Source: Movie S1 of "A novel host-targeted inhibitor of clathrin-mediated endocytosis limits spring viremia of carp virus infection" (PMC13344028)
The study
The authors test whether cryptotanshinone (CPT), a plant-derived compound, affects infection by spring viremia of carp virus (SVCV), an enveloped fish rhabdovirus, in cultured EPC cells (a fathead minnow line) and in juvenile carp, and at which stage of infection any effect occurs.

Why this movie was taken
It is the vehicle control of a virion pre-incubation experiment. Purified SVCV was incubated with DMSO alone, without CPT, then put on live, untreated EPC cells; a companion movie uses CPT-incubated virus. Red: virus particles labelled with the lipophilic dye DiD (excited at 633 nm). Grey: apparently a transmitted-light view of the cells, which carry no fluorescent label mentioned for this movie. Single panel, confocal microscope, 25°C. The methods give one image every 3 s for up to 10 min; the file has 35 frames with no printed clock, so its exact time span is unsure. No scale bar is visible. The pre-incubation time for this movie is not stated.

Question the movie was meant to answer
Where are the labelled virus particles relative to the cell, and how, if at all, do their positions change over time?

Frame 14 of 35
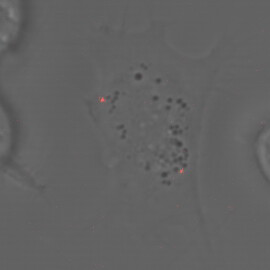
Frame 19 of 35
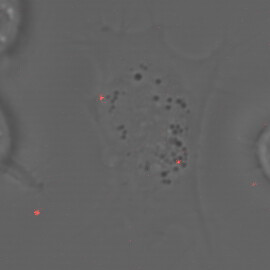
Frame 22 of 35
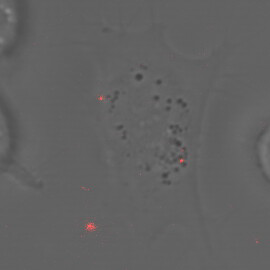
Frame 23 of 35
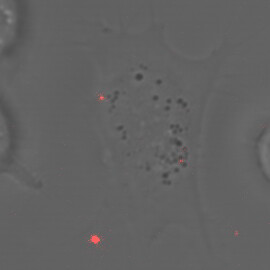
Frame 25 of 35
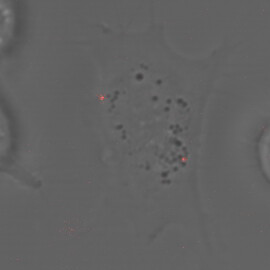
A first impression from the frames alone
The granule-side particle seems to travel part-way round one granule. Frames: relative to what looks like the same rim granule, the particle lies on its lower inner side at frame 14, on the inner side by frames 16-19, above it near frame 25, and above and slightly outside it by frame 35. The separation stays at roughly one to one and a half granule widths. The notes read this as an inward move, then an outward return past several granules. A curved path around one organelle would explain both phases with no reversal of transport. Inference: the virus or its vesicle could be skirting an obstacle, sliding on a curved track, or held near that organelle. A surface particle above the granule could give the same projection.

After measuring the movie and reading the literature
Virus particle skirts one granule, once
In one of seven long-tracked virus signals, the particle passed about half-way round a dark granule after first overlapping its image, but two straight movements describe the path better than a circle round the granule, and whether the granule steered it is untested.

Two tests that the causal claim needs come first. Depth, and the identity of the granule, cannot be tested: there is one optical plane and no organelle marker. The path-model test could be run and went against the claim: for frames 14-35 two straight legs fit better than a circle round the granule (AICc -30.8 against -11.0).

What is seen is real. One labelled particle, of seven long tracks in four movies, turns 184 degrees round one rim granule between frames 14 and 35 while its spacing stays at 5.0 +/- 0.74 pixels, about 1.3 granule widths. The granule is the same object throughout, and five other nearby granules do not serve as the centre. Random, confined or reordered walks almost never do this (0 to 0.065%), so motion is directed.

That does not make the granule the cause. At frames 12-13 the particle lies over it, 1.3 to 1.5 pixels from its interpolated centre. Starting the measurement at frame 12 leaves -25 degrees, at frame 18 -89. Half of the turn takes five frames. The outward leg, frames 18-35, fits a line better than the granule circle in image coordinates, though slightly worse in the granule's own frame. It runs through a gap where a second granule is for a time closer. Particle and granule do not step together. Shifting the same bent path over the cluster gives a comparable, looser fit to some granule in 2-3% of placements: unusual, but chosen after viewing.

The simplest reading is two-leg travel along a crowded organelle edge, with the granule in the pocket of the bend, about 65%. Steering by the granule is about 15%; a surface particle in projection, or tethering, is less likely but not excluded. Vesicle, microtubules and track switching are all inference.

The other movies cannot settle it. No half-turn appears in any of three, but only two other tracks stay near a detected dark point, and one of those points is probably the particle's own overlay.

The paper already draws what looks like this route: the DMSO 'Trail' in Fig 3G is the same hook by eye. It shows no granules there, and the passages read describe inward movement only. Vesicles passing vesicle-sized obstacles are documented in 3D in PMC5482975. What is left as new is one virus example with its cause unknown. A decisive test would be 3D imaging with lysosome, lipid-droplet and microtubule markers over many encounters.

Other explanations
Steric skirting or a track curved round the granule (15%). For: 184°, CV 0.15, minimum 3.5 px after frame 14; circle adequate in the granule frame for 18-35. Against: overlap at 12-13 unless depth differs; two lines fit better; 1 of 7 tracks.

Held near or tethered to the granule (6%). For: steady spacing; both move up over 18-35 (particle 4.1 px, granule 2.2 px). Against: weak step correlation; two other rim granules also move up 1.7 and 2.4 px, so the cluster edge moved.

Surface particle or another depth, seen in projection (12%). For: single plane, overlap at 12-13, no membrane or depth marker. Against: slows at the cluster and follows a gap between granules; weak evidence. Not excluded.

Noise, wrong granule or random confined motion (2%). Against: continuous granule track and nulls.

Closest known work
Nearest opened: PMC5482975 (passages read). 3D tracking of endolysosomes; in 23/26 encounters the tracked vesicle showed off-axis-like motion as it passed an obstructing vesicle, closest centre distance 249 nm on average. Same: cargo passing a vesicle-sized body. Differs: both labelled, 3D, microtubules imaged, no virus. Left as new here: only that the cargo is a labelled SVCV particle and the body an unidentified dark granule, in one event, with cause untested.
PMC6256031 (passages read): fish reovirus tracking, slow at the periphery, then directed inward; no granule-centred path in the passages read.
Search openings only, not opened: PMC9035719 (3D endocytic cargo dynamics), PMC6823667 (crowding review), PMC2592694 (dengue entry tracking).
No result seen in my searches (titles and abstracts only) describes a rhabdovirus circling one organelle.

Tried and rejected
Wrong granule, drift: rejected. Random, disc, annulus and shuffled walks: rejected as full explanations. Another granule or a static circle as centre: no better. Co-movement: not supported. Arc over the whole visit: rejected. Granule circle as best path model for 14-35: came out against. Special avoidance of all granules: not shown (92% of random placements kept at least as clear; the minimum comes from the faint patch at 25-27). The 'strict' relocation zero is uninformative, as it demands an exact match. First left-particle track failed, redone. My first draft said neighbours move <=1 px; corrected to 1.0-1.7 px. Cannot be run on these files: depth, granule identity, membrane and microtubule markers.

